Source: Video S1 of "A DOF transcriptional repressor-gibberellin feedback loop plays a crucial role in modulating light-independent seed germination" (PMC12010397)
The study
The authors compare seeds of Cardamine hirsuta with those of its close relative Arabidopsis thaliana and some other Brassicaceae. They test how light, the hormones gibberellin and abscisic acid, and the transcription factor DAG1 affect germination.

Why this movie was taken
It is a time-lapse of seeds kept in the dark, to compare species. The methods say Arabidopsis and Cardamine seeds were filmed with a custom infrared imaging setup, one image every 1 h; the file has 73 frames. The image is greyscale transmitted-type contrast with no fluorescent marker; seeds look dark on a pale background. There is one panel with two horizontal rows of eight seeds: larger seeds above, smaller seeds below. The rows are not labelled; the paper calls Arabidopsis small-seeded, so the lower row is probably Arabidopsis and the upper Cardamine, but this is inferred. Genotype is not stated for the video (presumably wild type). No clock or scale bar is visible, and the time from imbibition to the first frame is not given.

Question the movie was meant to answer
What do the seeds of each row do over time in darkness, and do the two rows differ?

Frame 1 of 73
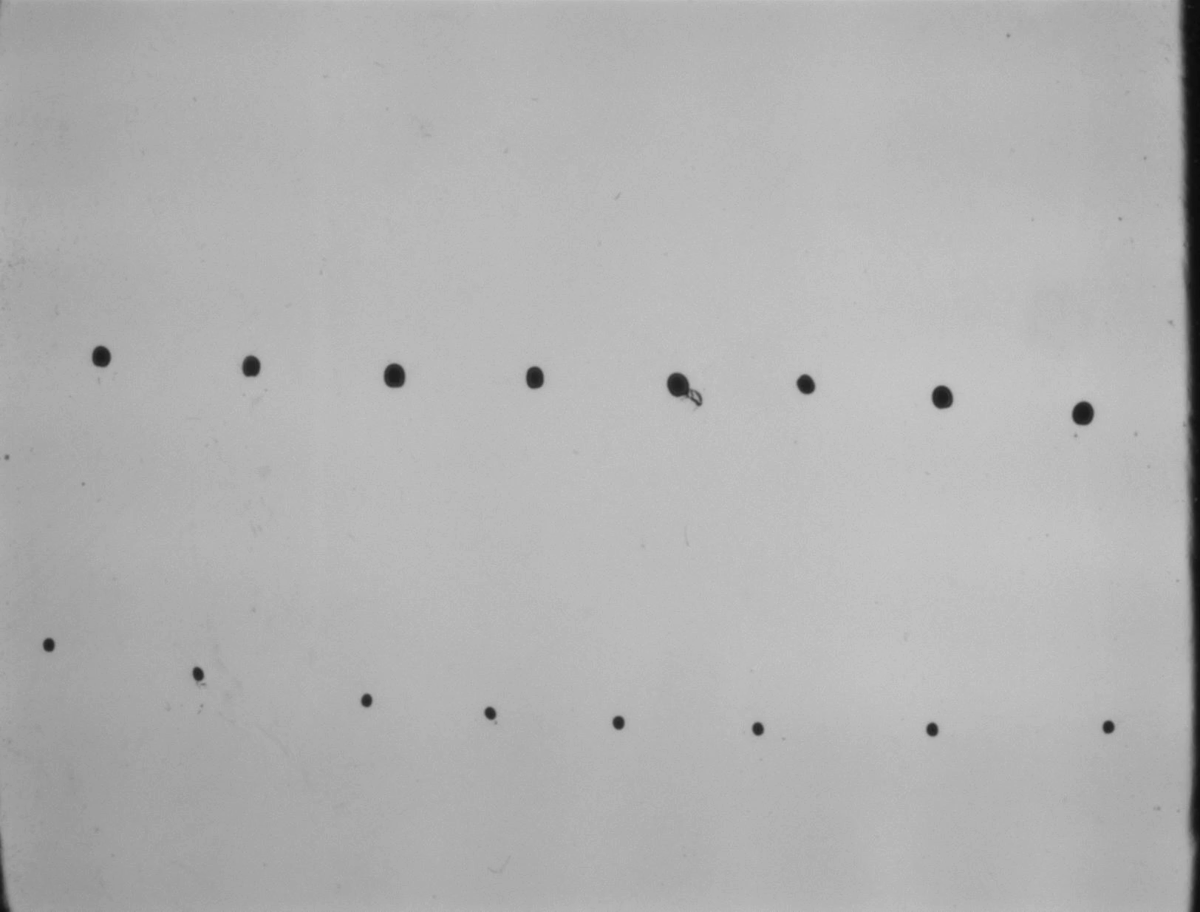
Each seed is a small embryo, radicle and folded cotyledons, held inside one living layer of endosperm and a dead, pigmented seed coat. Germination is a contest between the embryo's push and the restraint of these layers. In Arabidopsis, light converts phytochrome to its active form, which removes PIF1 (PIL5) and so raises gibberellin and lowers abscisic acid. Gibberellin triggers loss of DELLA repressors, the radicle cells elongate, and the endosperm over the radicle tip weakens until it ruptures. DAG1 works in the same pathway, repressing the gibberellin-synthesis gene GA3ox1. Darkness normally leaves the brake on, and infrared imaging lets the seeds be watched with little phytochrome activation. The experiment therefore asks whether each species can break its coverings without a light cue.

At this point no embryo has emerged: all sixteen seeds are compact, opaque ovals with no radicle. The looped strand on one large seed is thin and hollow-looking, so it is probably a scrap of seed coat or funiculus rather than a root. The eight larger seeds are probably Cardamine and the eight smaller Arabidopsis. They may already be imbibed, but the outlines cannot show water uptake, hormone state or whether a seed is dormant.

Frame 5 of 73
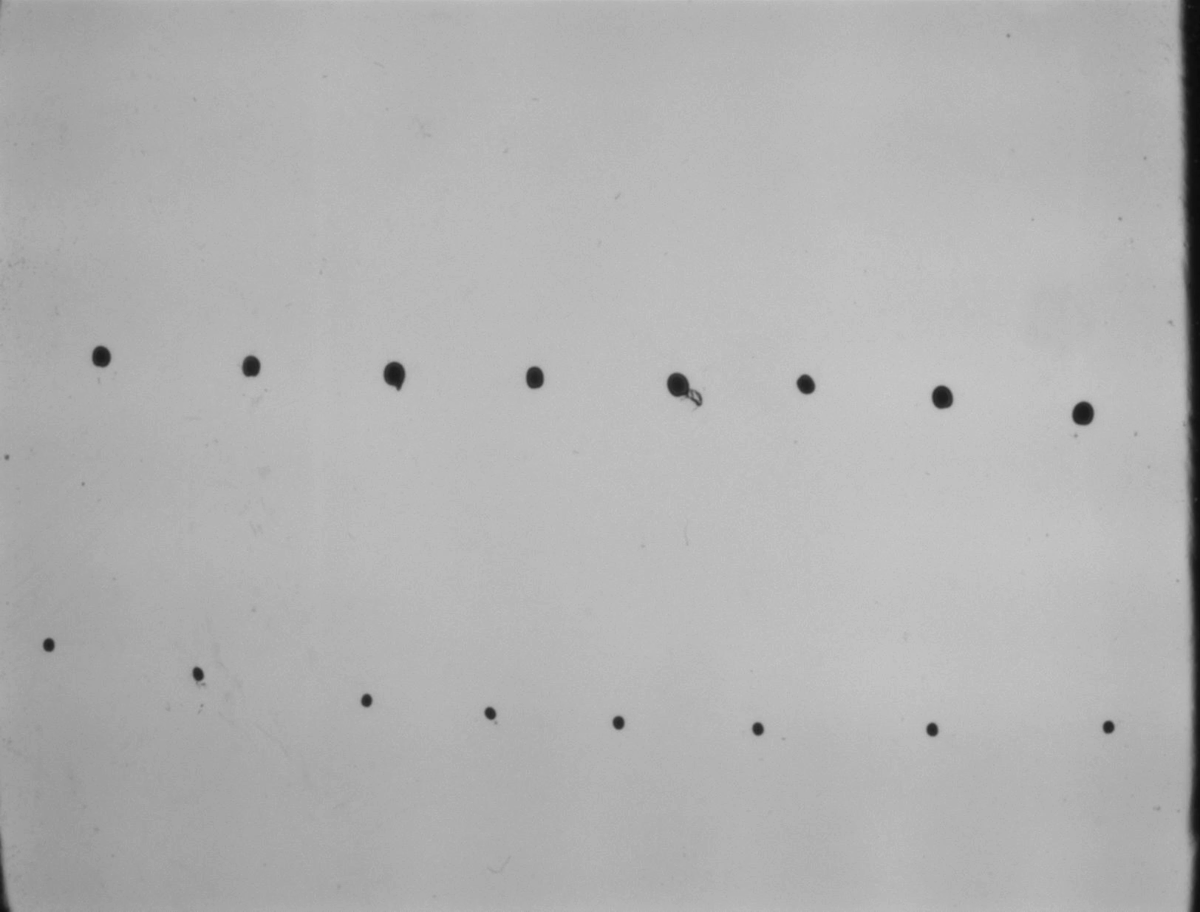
One embryo, in the third seed of the larger, presumably Cardamine, row, is starting to win against its coverings. A blunt bump appears at one end of that seed about an hour after the first frame and lengthens steadily into a short peg over the next three. Such directional growth fits a radicle pushed out by turgor-driven elongation of cells in the lower hypocotyl and radicle, rather than cell division. In related species the testa splits before the endosperm, but here I cannot tell whether the tip is still sheathed in endosperm.

Emergence this early suggests that imbibition and endosperm weakening were well advanced before filming began. This seed has therefore probably reached a sufficient gibberellin-to-abscisic-acid balance in the dark, although light received during preparation could have contributed.

The other seven large seeds and all eight small ones remain closed. The looped strand has not grown, supporting its reading as inert. One seed does not yet establish a species difference.

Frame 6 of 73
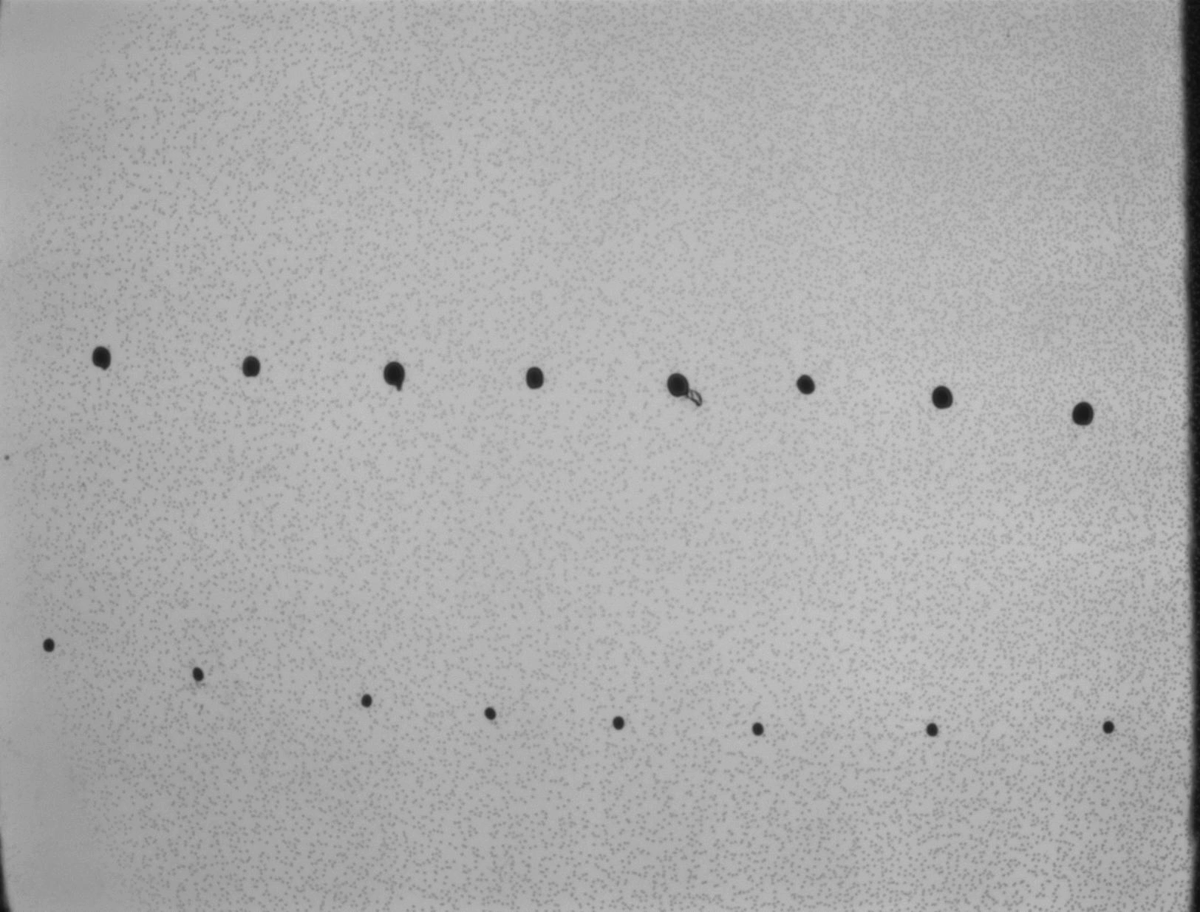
A second presumed Cardamine embryo is probably beginning to breach its coverings. Over this hour, the first seed in that row gains a small blunt projection at one end, much like the first sign of emergence in the third seed. The third seed's radicle remains extended as a narrow peg and has lengthened slightly at most, as expected if its cells are still taking up water and expanding against loosened walls.

If the new projection persists, two embryos will have reached the rupture threshold within hours of each other. Each seed has its own embryo growth potential and endosperm resistance, so even genetically similar seeds cross that threshold at different times. The fine speckling is probably condensation, which softens the outlines, so the new tip needs confirmation.

The other six large seeds and all eight presumed Arabidopsis seeds show no clear emergence. The lean is toward earlier dark germination in the larger-seeded row, but the closed small seeds may be merely slower rather than blocked.

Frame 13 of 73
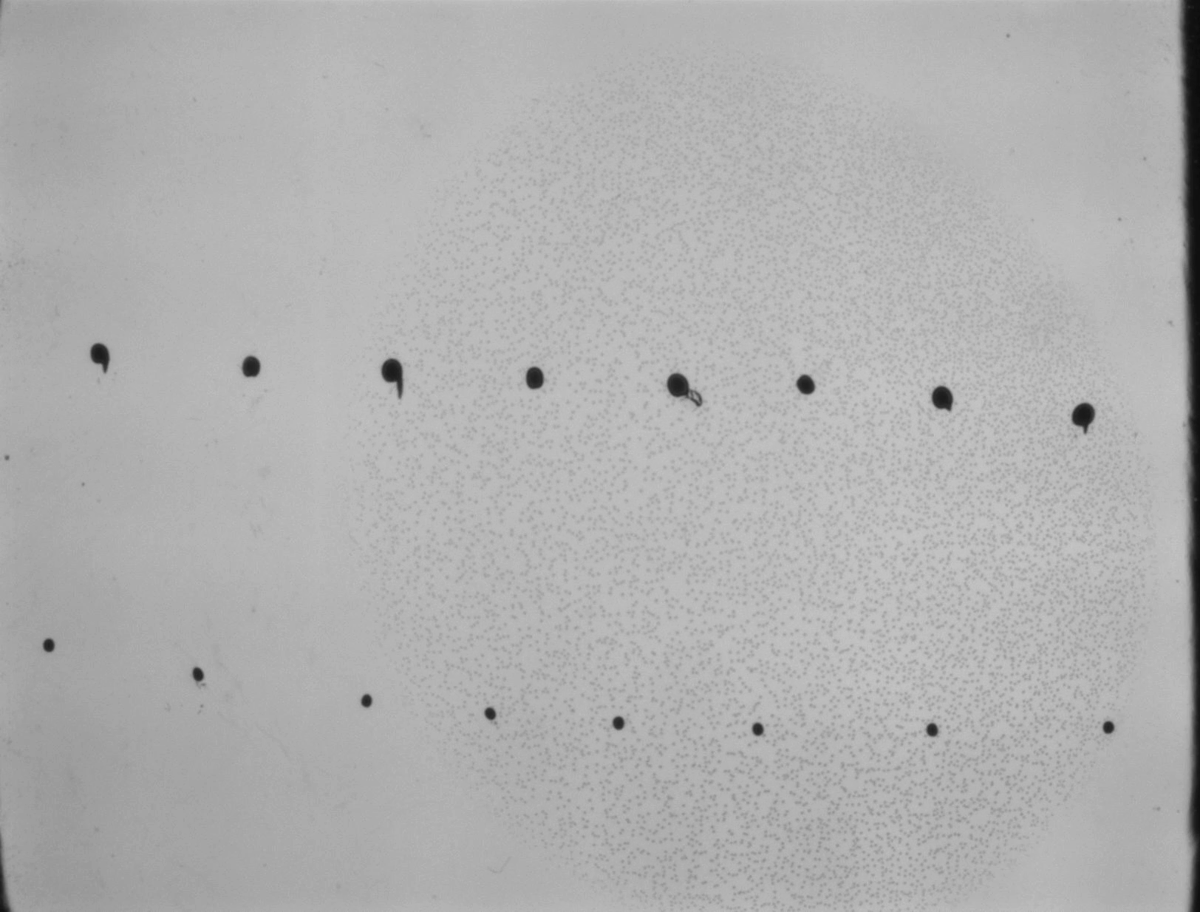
Germination is now spreading through the presumed Cardamine row. The first seed's tip persisted and lengthened, confirming emergence. The eighth embryo began to break out one to two hours into this interval and now has a short peg, and the seventh shows a blunt tip in the last two hours or so. Four of eight have therefore crossed the rupture threshold, hours apart.

The third seed's radicle is still extending and now reaches about two-thirds of a seed length beyond its coat. That coat, like the first seed's, has shifted slightly away from the growing tip, as expected if the axis pushes against the surface. This sustained growth fits continued water uptake and wall loosening once the coverings no longer restrain it. All four radicles head the same way, which could reflect gravitropism if the plate stands upright.

All eight presumed Arabidopsis seeds stay closed, including the first three, where the condensation has cleared. The difference between rows is strengthening, but delay still cannot be separated from a dark-imposed block.

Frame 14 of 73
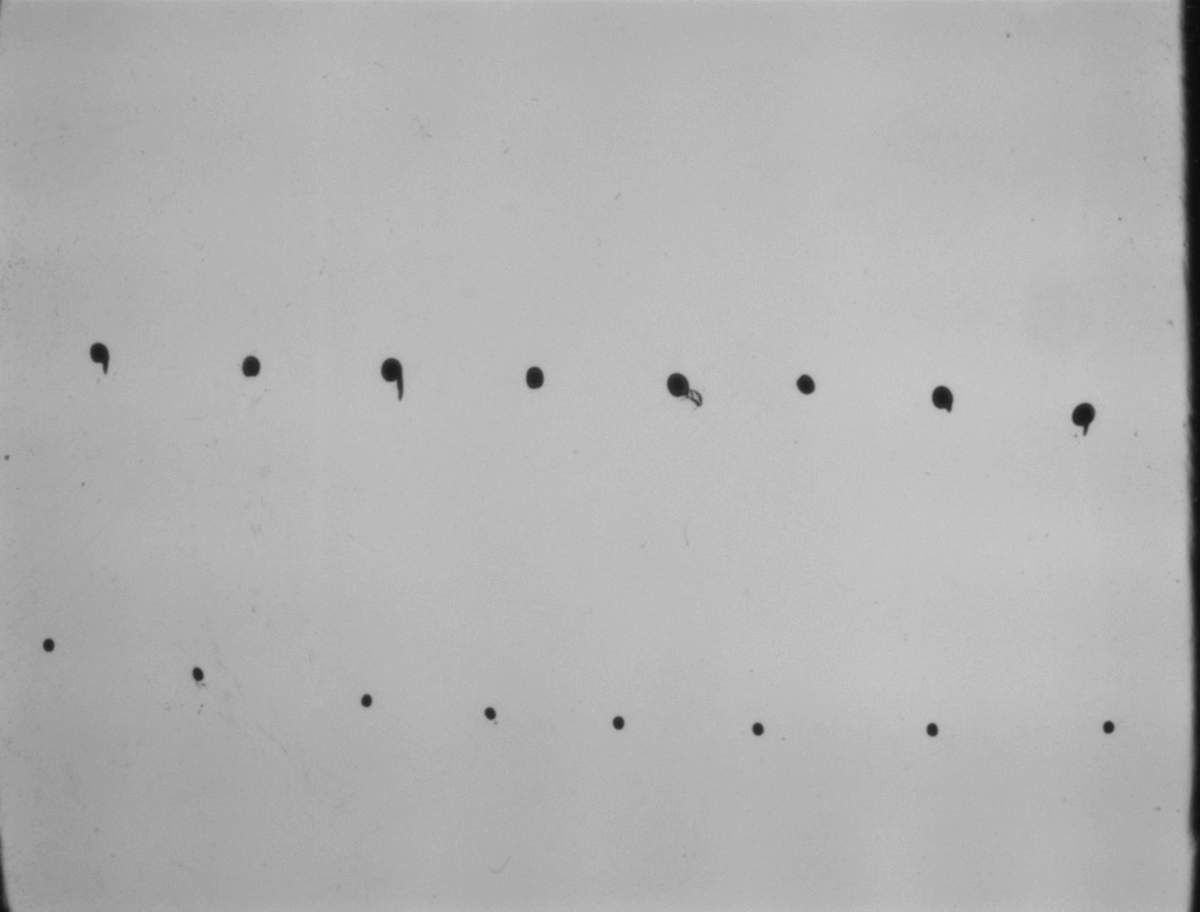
The four emerged Cardamine embryos (species still inferred from seed size) keep elongating, and no new seed crosses the rupture threshold during this hour. The seventh seed's blunt tip is now a distinct short peg, confirming that its radicle has emerged. The third and eighth radicles lengthen by a similar small step, while the first and seventh gain somewhat less, so growth is barely resolvable over one hour. That is the expected pattern if axis cells are expanding steadily by water uptake, with rupture itself being the discrete event that differs in timing between seeds.

The condensation has cleared, so the closed seeds can be judged more securely. The second, fourth, fifth and sixth large seeds still show no radicle, although the second has a somewhat flattened lower end worth watching. All eight presumed Arabidopsis seeds remain compact ovals, so their lack of emergence was not an effect of the droplets. The count stays at four of eight against none of eight, which still fits either slower germination or a dark-maintained block.

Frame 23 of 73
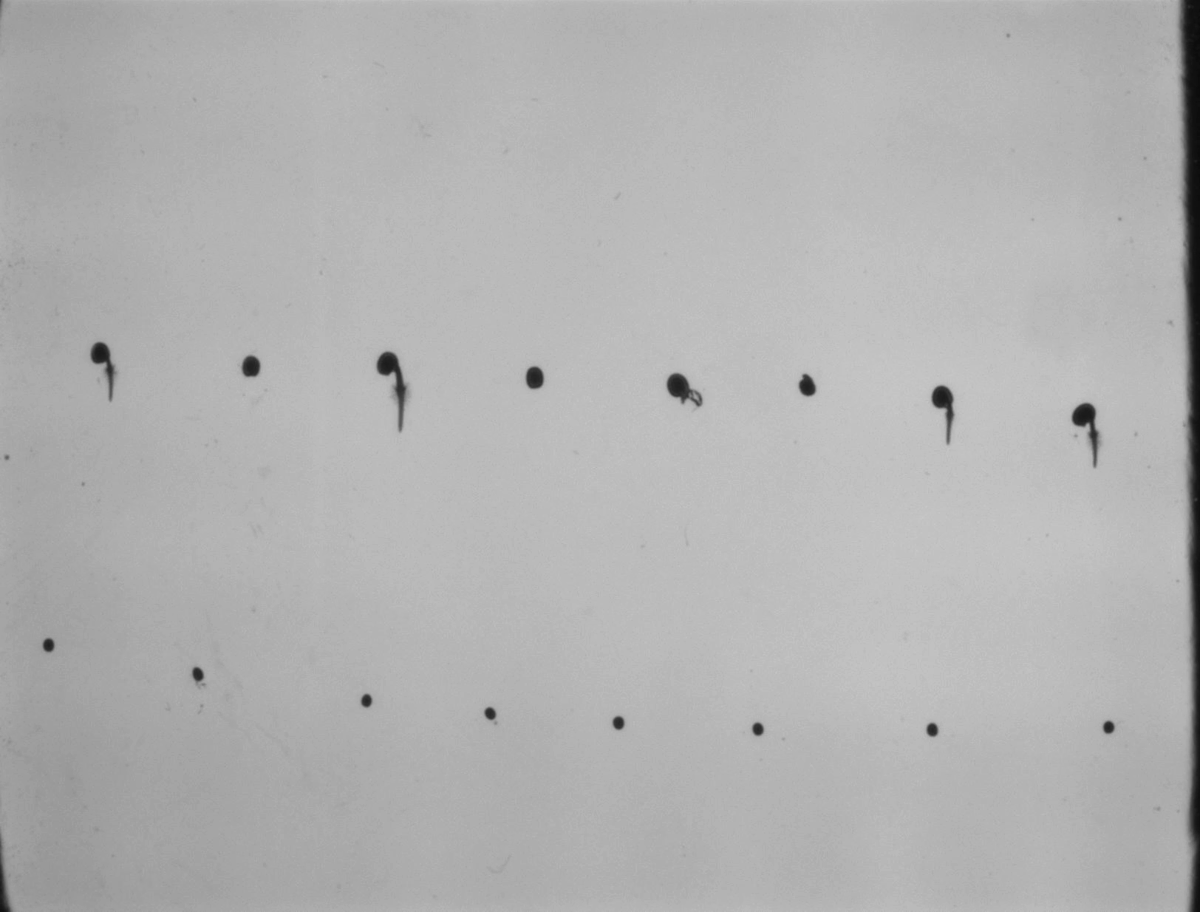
The four germinated embryos, still presumed Cardamine, are becoming rooted seedlings in the dark. Their axes have lengthened markedly over nine hours, and the length beyond the coat has nearly tripled in the third. A collar appears partway along that axis two to three hours into the interval and spreads into a fuzzy halo, with similar, smaller collars following on the others. These are probably collet hairs, which in Arabidopsis grow at the hypocotyl–root junction and stabilize the seedling before its primary root is established [PMC6382343]. In the third seedling, the tip advances well beyond a nearly stationary collar while the coat is pushed slightly backward. Root growth therefore now contributes most of the new length, probably with cell division beginning to supply cells for expansion.

The sixth seed gains a blunt point in the last three hours or so, probably a fifth emergence. It points opposite to the other radicles, so embryo position sets the exit site and later bending would test gravitropism. A small new projection beside the fifth seed's strand, in the last hour or two, is less certain. All eight presumed Arabidopsis seeds remain closed, making a dark block more plausible.

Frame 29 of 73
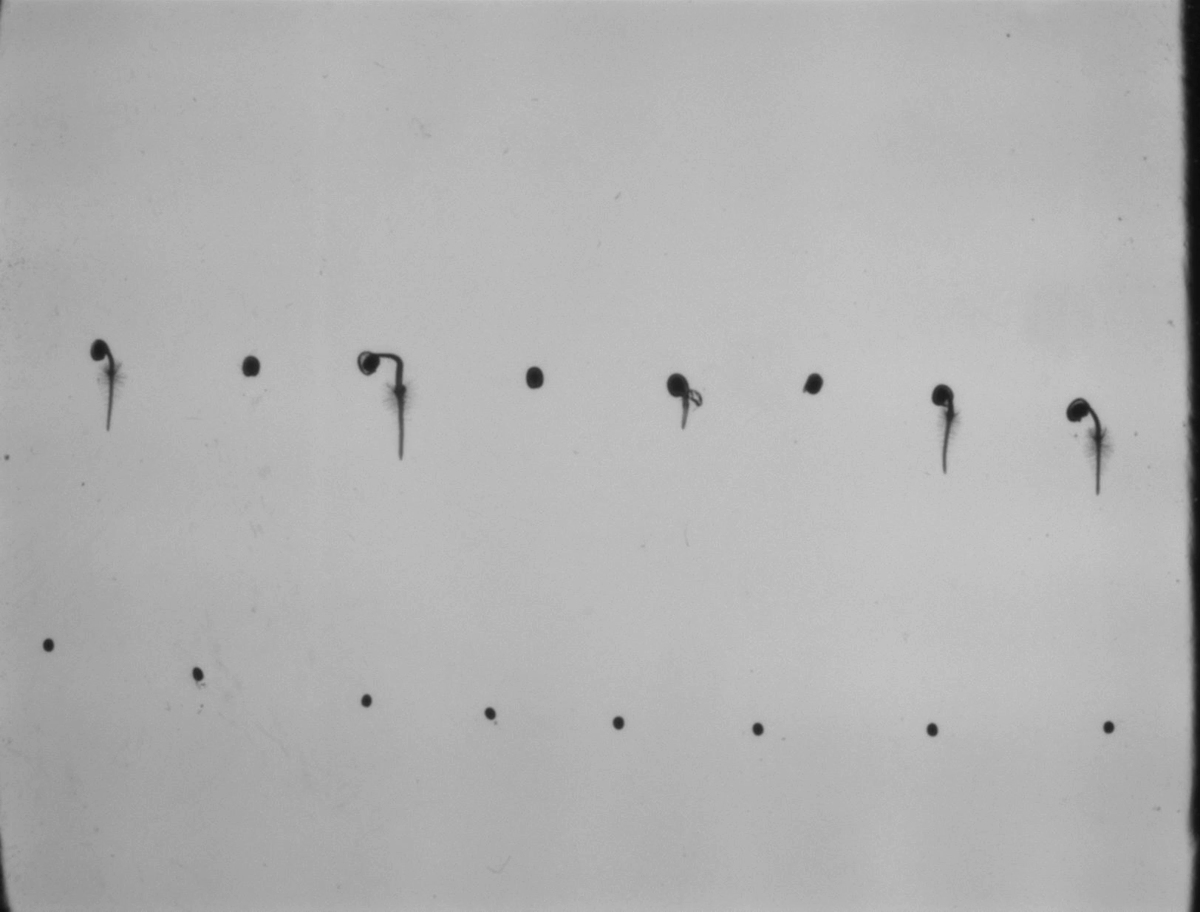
The older seedlings, presumed Cardamine, are now lengthening at both ends of the axis. In the third, the root tip keeps advancing below the nearly fixed hair collar, while the hypocotyl arches above it and carries the coat sideways. The coat then shows a pale, hollow rim, so the cotyledons are probably starting to slip out. The eighth begins the same sequence later. With collet hairs probably gripping the surface, hypocotyl expansion displaces the lighter seed end. This would suit dark growth, in which PIFs promote hypocotyl elongation in Arabidopsis, but a true apical hook is not yet resolvable.

The fifth seed's projection lengthens steadily into a radicle distinct from the inert strand. The sixth seed rolls and shifts, bringing its blunt tip round from upward to downward; radicle bending or pushing could cause this. Six of eight have now apparently germinated; the second and fourth remain closed, as do all eight presumed Arabidopsis seeds, further favouring a dark block over modest delay.

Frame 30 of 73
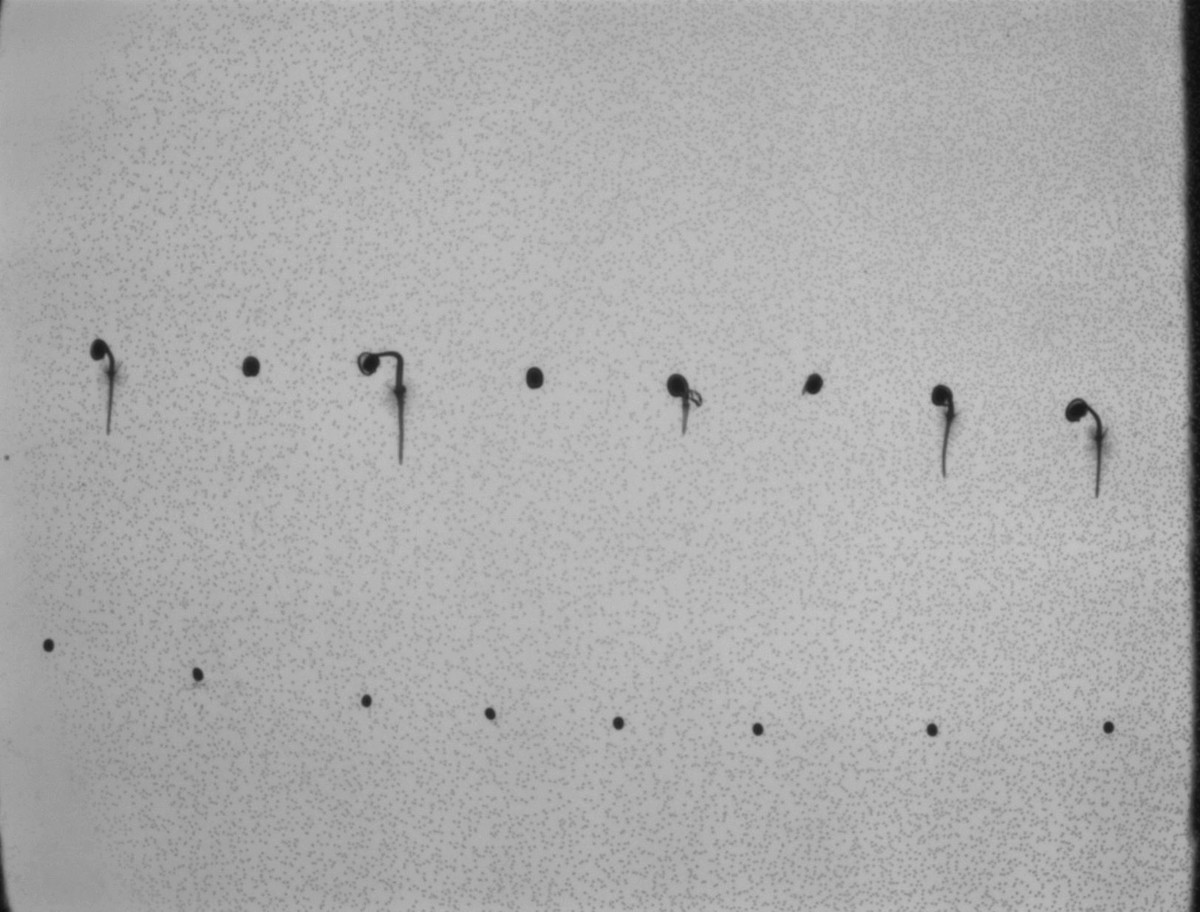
The sixth embryo, still presumed Cardamine, has now clearly escaped its coverings. Its blunt tip has become a narrow peg directed obliquely downward, which confirms the earlier tentative call. Its radicle is therefore past the rupture step, and its axis cells are probably expanding as their loosened walls yield to turgor.

The fifth radicle also advances visibly this hour, at least as much as the older roots, whose tips gain only a little. A slight darkening near its base could be the start of a hair collar, but returning condensation blurs fine hairs, so I would not count it yet. In the third and eighth seedlings, the collars stay in place while the root tips extend, consistent with growth concentrated below an anchored junction.

The second and fourth large seeds and all eight presumed Arabidopsis seeds remain closed. Six of eight against none of eight still favours a stronger dark restraint in the small seeds, without showing which hormone imposes it.

